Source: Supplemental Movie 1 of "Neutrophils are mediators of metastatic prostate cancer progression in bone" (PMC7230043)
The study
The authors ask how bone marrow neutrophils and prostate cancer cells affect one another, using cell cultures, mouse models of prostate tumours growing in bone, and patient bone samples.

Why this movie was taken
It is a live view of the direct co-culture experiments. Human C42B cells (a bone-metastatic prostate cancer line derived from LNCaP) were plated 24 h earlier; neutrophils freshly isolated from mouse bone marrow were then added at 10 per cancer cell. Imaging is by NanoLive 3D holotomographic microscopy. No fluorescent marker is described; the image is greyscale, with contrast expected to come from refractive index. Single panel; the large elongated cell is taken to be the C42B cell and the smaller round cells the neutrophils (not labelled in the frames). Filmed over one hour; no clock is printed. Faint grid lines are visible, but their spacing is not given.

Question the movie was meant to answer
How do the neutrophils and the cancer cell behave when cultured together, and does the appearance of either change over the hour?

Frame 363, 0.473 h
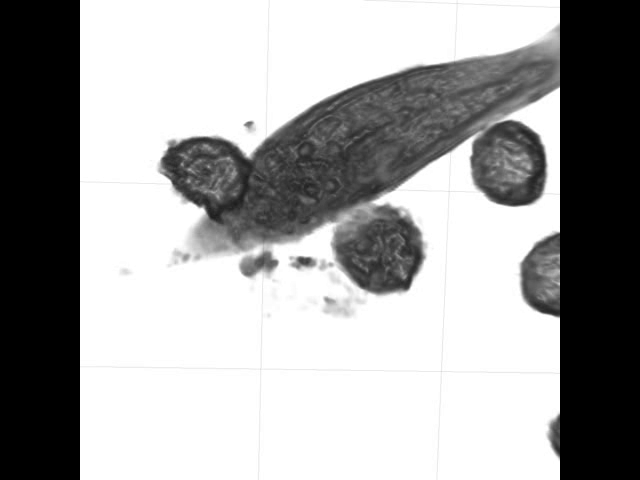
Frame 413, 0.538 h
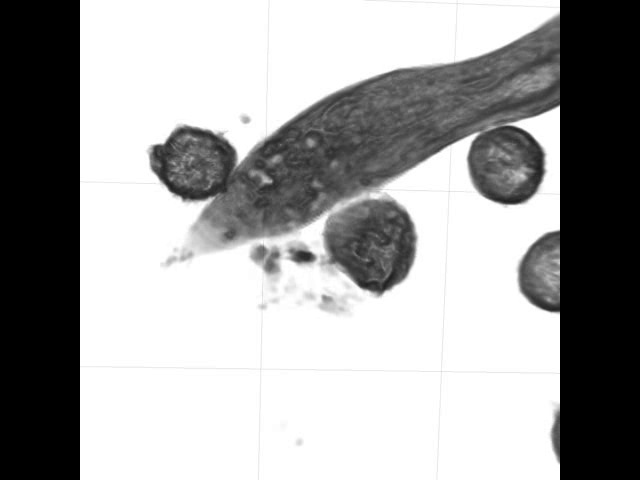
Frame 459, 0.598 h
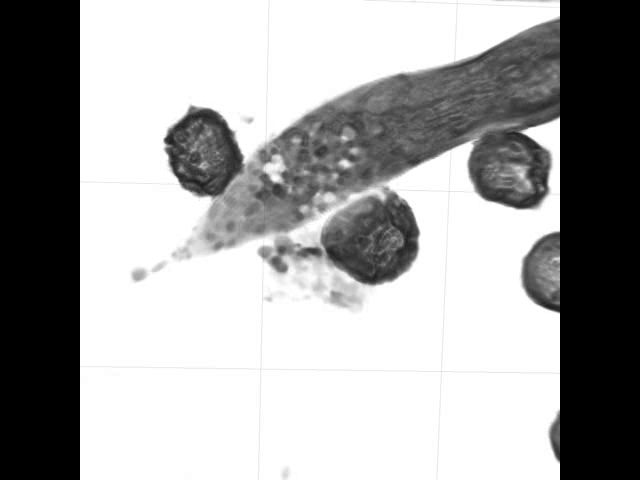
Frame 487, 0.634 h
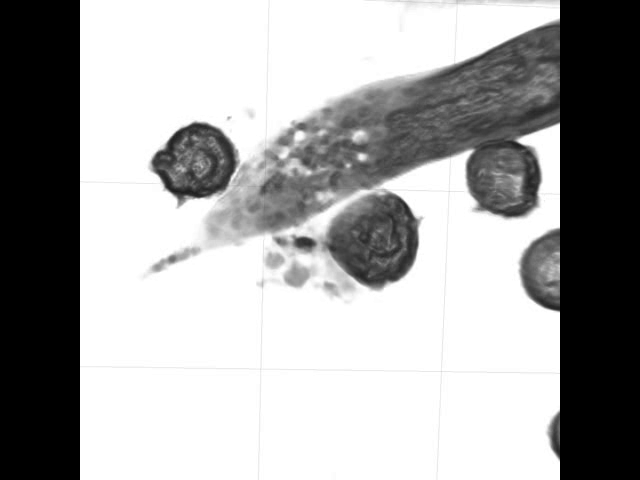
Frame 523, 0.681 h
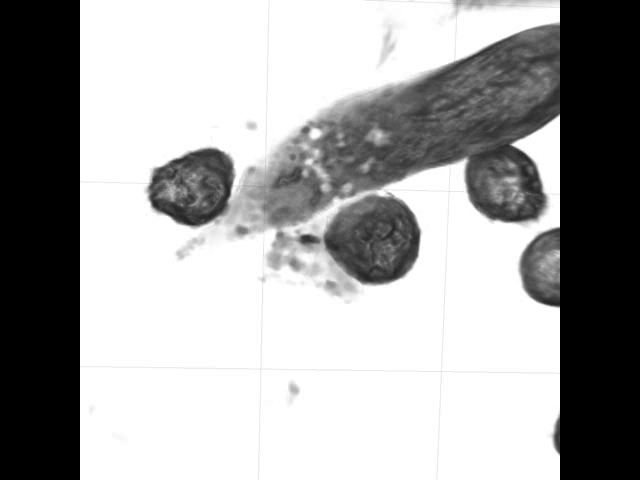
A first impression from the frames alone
Dry mass fills the long process just before the opposite end pales: the cell may be evacuating toward one side. Seen: the pale neck of the long process at 0.457 h becomes thick and dark by about 0.486-0.513 h, and the pale, dark-rimmed spindle there loses its earlier outline. Only afterwards, from about 0.557 h, does the opposite end pale and fill with vacuoles. Inference: cytoplasm, perhaps with the nucleus, moves toward the process and leaves a depleted tail. Part of the 'injury' could then be mass transfer or a polarity switch away from two neutrophils rather than leakage. The notes treat the widening and the paling separately, but their order suggests a link.

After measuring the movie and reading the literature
Cancer cell contents slide into its long arm
In the one filmed prostate cancer cell, material slides into its long arm about four minutes before its opposite half turns pale and bubbly, but whether the slide causes the paling, or neutrophils cause the slide, is untested.

This is one cell in one movie, with no neutrophil-free control. In it, the order the first reader saw is real; the proposed emptying is only partly supported.

The neck strip nearly doubles in width (51 to 95 px) and gains about 2.5-fold in integrated darkness, starting near frames 330-350. The core of the opposite half begins to pale near frames 397-401 and bright vacuole-like patches follow, about four minutes later. The order is not perfectly clean, because the extreme tip had been paling since about frame 200. Display scaling is an unlikely cause: neutrophil grey is steady over the event.

The change is more than a local darkening. Kymographs show internal texture sliding toward the process. Patch tracking gives 50-65 px of forward movement in the front half between frames 341 and 441, while the tail barely moves and is drawn in mainly after frame 441. The flow then partly reverses. Front first and rear later is the ordinary order for an elongated cell that stretches and retracts.

Whether the shift causes the paling was tested and not established. A flux budget in display grey looked plausible inside the event, but fails its control: outside frames 341-501, flux and darkness change agree in sign in only 5 to 8 of 14 intervals. I therefore withdraw any percentage for how much paling is transfer. Other measurements oppose full evacuation. Tail texture that hardly moved still paled strongly, whereas material that entered the process did not. Visible-cell darkness fell by 16-26%, some of it by leaving the field. Of three forward runs, only the largest was accompanied by vacuoles. A local change in the tail, such as thinning, swelling or leakage, is probably also needed; these cannot be told apart without volume or calibrated refractive index.

The source paper does not describe the shift. It uses the movie to support apoptosis, and Fig. 3c shows a rounded blebbing cell. Supplementary Figs 3, 4 and 7 contain co-culture counts, confluence and a kinase array only. The nearest paper opened shows Dictyostelium moving away from a laser wound. A related study found rear-first movement from a repellent and front-first movement to an attractant. This movie is front-first, and a neutrophil sits beside the process the cell enters, so escape from neutrophils is a weak and untested idea.

What remains is modest: in this cell, paling of one half coincided with a measurable shift toward the other, so the pale half should not be read as lysis alone without a volume or mass measurement.

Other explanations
1. Local injury, swelling or leak at the tail is primary, the shift secondary or coincidental (about 30%). For: vacuoles, in-place paling, lower visible total, tip paling from f200. Against: exit filling and flow begin about 50 frames before body paling.
2. Complete evacuation explains all the paling (about 5%). For: paling coincides with the largest of 3 forward runs. Against: static tail texture pales; the balance fails its control.
3. Projection, depth or rendering change only (about 5%). For: one rendered view, uncalibrated. Against: texture translates tens of px, the neck nearly doubles in width, neutrophil grey is stable to f531.
4. Unlisted cause (about 5%), including tension from an object beyond the right edge; the process leaves the field.
Separate question, not exclusive with the above: escape from neutrophils (about 8%). For: movement is away from the end overlapped by the upper neutrophil, and an early protrusion there withdrew. Against: 1 cell, no control, a neutrophil lies beside the process it moves into, flow partly returns after f531, and order is front-first rather than the rear-first order described for a repellent in amoebae.

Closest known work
Nearest opened: PMC6414676, Dictyostelium cells wounded by laser withdraw the wounded front and migrate away (similar result confirmed in 30 cells in streams). Same: withdrawal of one end, movement the other way. Differs: defined wound, amoeba, no neutrophils, no paling measured. What is left as new is one C42B cell in which axial flow into a process precedes pale, vacuolated change of the other half.
PMC7230043 (source; opened, passages): contact, caspase signal and blebbing, not the shift.
PMC5863766 (opened, passages): attractant gives front first, rear delayed about 14 s; repellent gives rear first. The movie is front first, over minutes.
PMC6391022 (opened, passages): blebs fill by redistribution without volume gain, shown with optical flow; different cell and scale.
PMC6922317 (opened, passages): Nanolive organelle dynamics and dry-mass flux; no attacked cell in the passages read.
PMC11174527 and PMC6863396: search abstract only (tomography of cell death; rear retraction).

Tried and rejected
The flux budget gave flux/loss of 1.4-1.7 at f351-401 and 0.54-0.79 at f401-481 (255-grey), or 1.0-1.3 and 0.42-0.62 (log darkness), but failed its control outside the event window and is withdrawn as a quantitative share. Dense optical flow at 10-frame lag gave spurious motion in the debris box. Patch tracking at u130-170 has weak correlation (0.37-0.65) around f341-401 and is not relied on; the Lagrangian paths starting at u110-200 in a check use it in part. First width script crashed, rerun in a check. Nucleus not identifiable. Searches found no direct precedent, but cover open titles and abstracts only.

